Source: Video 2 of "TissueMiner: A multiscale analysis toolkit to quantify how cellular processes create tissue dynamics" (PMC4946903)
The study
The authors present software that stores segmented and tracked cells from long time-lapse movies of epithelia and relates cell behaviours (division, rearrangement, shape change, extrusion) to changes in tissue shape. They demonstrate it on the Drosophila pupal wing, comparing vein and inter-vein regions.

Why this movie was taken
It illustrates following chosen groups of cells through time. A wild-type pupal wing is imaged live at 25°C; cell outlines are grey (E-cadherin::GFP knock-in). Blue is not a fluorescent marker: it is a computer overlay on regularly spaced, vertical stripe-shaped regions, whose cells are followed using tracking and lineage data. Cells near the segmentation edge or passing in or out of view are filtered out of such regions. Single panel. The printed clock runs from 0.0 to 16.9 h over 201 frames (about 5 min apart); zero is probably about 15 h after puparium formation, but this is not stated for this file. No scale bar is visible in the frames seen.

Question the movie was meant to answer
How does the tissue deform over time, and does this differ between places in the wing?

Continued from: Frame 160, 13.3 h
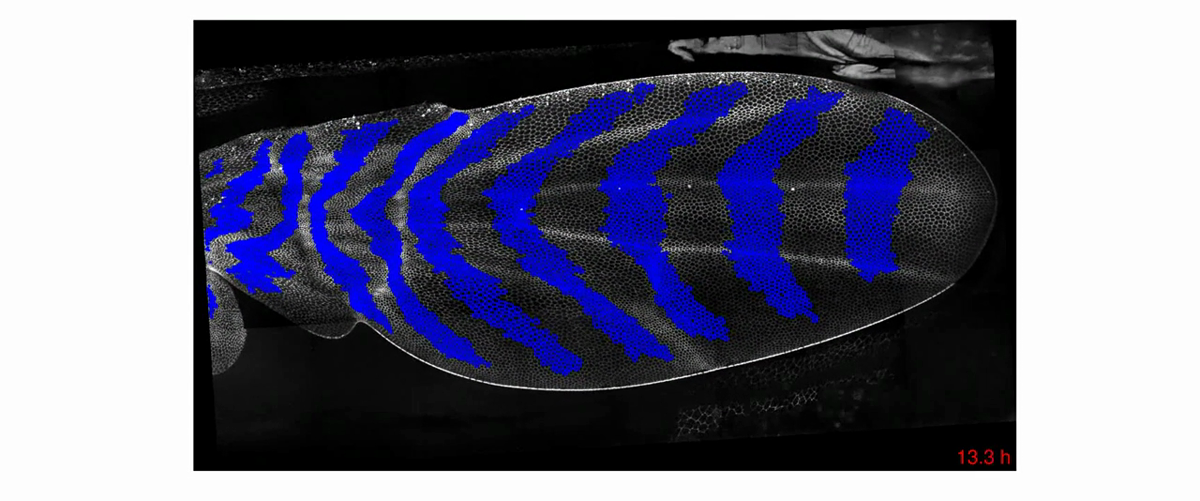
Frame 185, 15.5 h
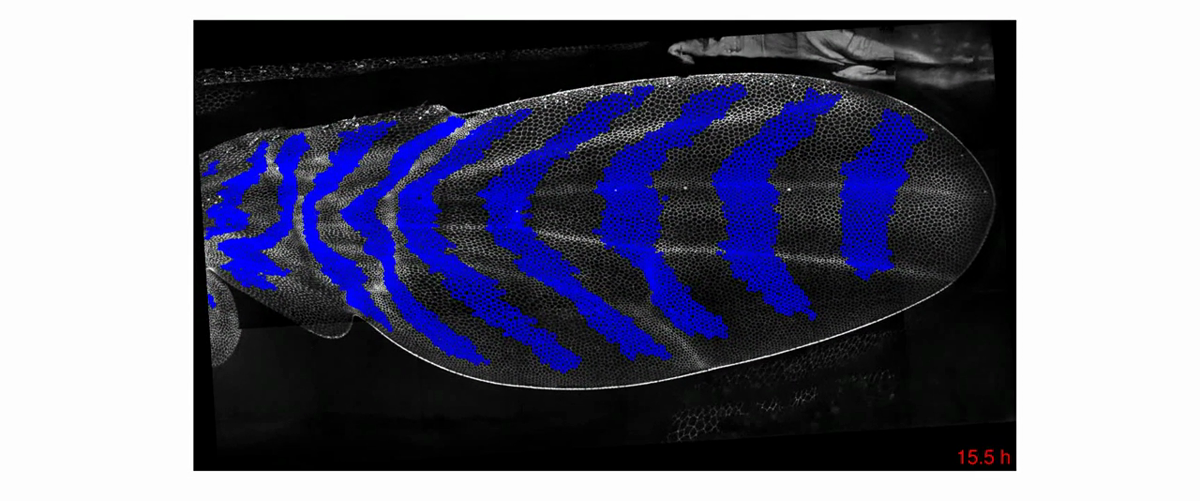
The wing is settling close to its final pupal shape, with the remaining movement confined mostly to the hinge and the blade next to it. The centres of the third to fifth cohorts still creep steadily proximally, up to about twice as far as the crossvein pair, while the second lags slightly. Tissue between the second and third therefore still shortens a little, and tissue between the fifth cohort and the pair lengthens.

Beyond that, the pair and the three L3 sensilla drift together by a very small, similar amount. The distal half is thus hardly stretching internally. Posterior stripe ends are almost stationary, and blade width hardly changes. This fits a weakening hinge pull balanced by margin anchorage, although stiffening of the tissue could also slow the flow.

The notch beside the third cohort still edges proximally. Tightly packed, bright arcs persist between proximal cohorts, probably compressed cells, shallow folds or both; the most distal arc follows the likely hinge-blade border. The provein bands persist, and distal inter-vein cells remain compact polygons, probably because rearrangement has already relaxed their earlier stretch.

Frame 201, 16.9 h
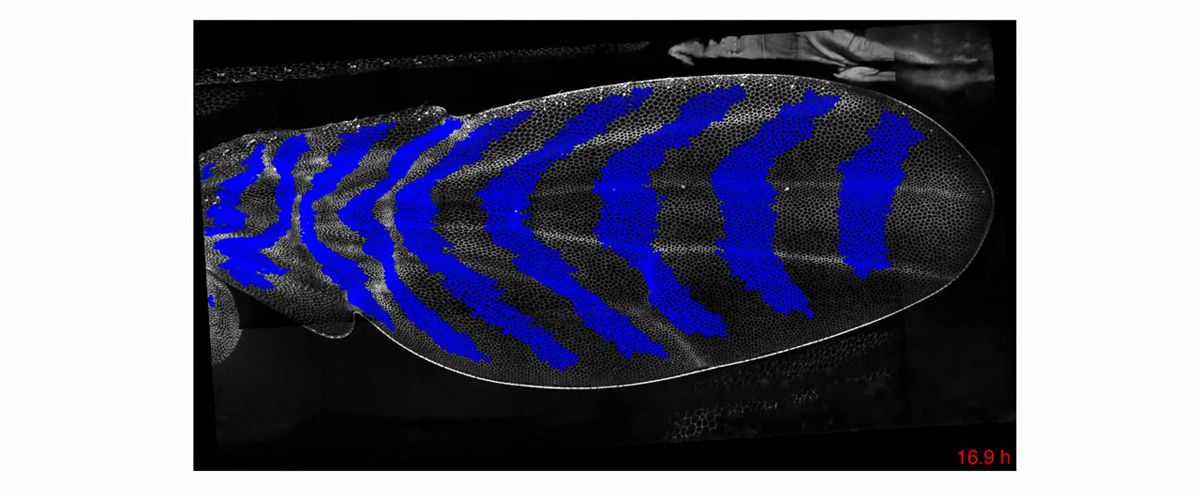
The wing has nearly come to rest, with remaining deformation a slow creep. The centres of the third and fourth cohorts edge proximally. The L3 sensilla and outermost cohort drift slightly the same way, the crossvein pair hardly moves, the tip is still, and blade width is essentially constant. Hinge pull and margin anchorage are therefore probably close to balance, although stiffening tissue would look similar.

Provein bands keep their positions, with L3 and the probable L4 almost along the proximal-distal axis. Distal inter-vein cells remain compact, fairly regular polygons, as expected if neighbour exchange has relaxed stress. In other work, such packing becomes more hexagonal before wing hairs form; no hairs are evident here.

Overall, the originally straight cohorts have become bowed most strongly at the hinge-blade border and in mid-blade, in the fourth to sixth cohorts, and only mildly near the tip. The most proximal two are narrowed and crumpled rather than bowed. Deformation clearly differed by place: the hinge shortened and narrowed, while the distal blade lengthened toward an anchored tip.

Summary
The pupal wing is an epithelial sheet joined by E-cadherin junctions. The first three cohorts lie mostly in the hinge, the fourth crosses the hinge-blade border, and the rest are in the blade. In other work, hinge contraction pulls on the blade while Dumpy tethers its margin to the cuticle (PMC4574473). This movie shows the tissue motion, not the forces.

From 0 to about 3.3 h, cohorts began to bow toward the hinge, a posterior cleft formed at hinge level, and even distal cohorts narrowed. Large, rounded apices gave way to smaller ones as cells divided. Flow was fast from about 2.6 to 7.4 h, peaking near 4 h. Blade cells became elongated together along the proximal-distal axis from about 2.6 h, peaked near 6.4–7.4 h, and returned almost to their starting shapes distally by 13.3 h. By 10.8 h, the anterior-crossvein sensory cells in the sixth cohort had completed about 90% of their hingeward travel, while the tip hardly moved. The hinge shortened and narrowed, distal blade lengthened, and both margins were sculpted. Probable provein bands appeared by 7.4 h and then sharpened. From 13.3 h movement was slight, persisting mainly proximally, and by 16.9 h the wing was nearly at rest.

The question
Deformation clearly differs along the proximal-distal axis. Between 0.0 and 16.9 h, second-to-fourth cohort spacing, mostly hinge, falls by just over half, whereas distal cohort spacing grows about 1.4-fold and tissue beyond the outermost cohort roughly doubles in length. The second cohort loses about half its anterior-posterior length. The outermost loses about a quarter, mostly before 3.3 h; edge filtering may exaggerate it. Bowing is greatest in the fourth to sixth cohorts, with centres outrunning margins. The answer is partial: regional shape change is clear, but stripes cross veins and inter-veins together. Divisions and rearrangements are separated only in the study's companion maps of this wing, and extrusions were not assessed.

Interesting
1. Cells stretch, then relax, while the tissue keeps lengthening. After about 7.4 h distal cells round up although their tissue still stretches. In the companion rearrangement map, neighbour exchanges run along the anterior-posterior axis until about 5.5 h and along the proximal-distal axis from about 7.4 h, so they first oppose and later supply the lengthening. The shape change is clear; what turns the exchanges is not. Compare wings with margin tethers cut before and after the switch, and repeat with division blocked.

2. Local margin sculpting. The cleft (from 1.6 h) lies at hinge level. The second posterior notch and anterior indentation (clear at 10.8 h) lie at the two ends of a tightly packed arc, probably the hinge-blade border. Gaps in anchorage, compression-driven buckling or constriction along that border could cause them. The shapes are certain, the cause is not, and the alula identity is tentative. Map Dumpy, laser-cut the margin-cuticle connections, and image in depth.

3. V-shaped cohorts centred between probable L3 and L4. By 10.8 h the fourth to sixth cohorts point sharply toward the hinge there. Flow could simply be greatest farthest from tethered margins, or proveins could differ mechanically. The shape is clear, the vein link a guess. Compare recoil after ablation in vein and inter-vein cells, and repeat in vein-patterning mutants.

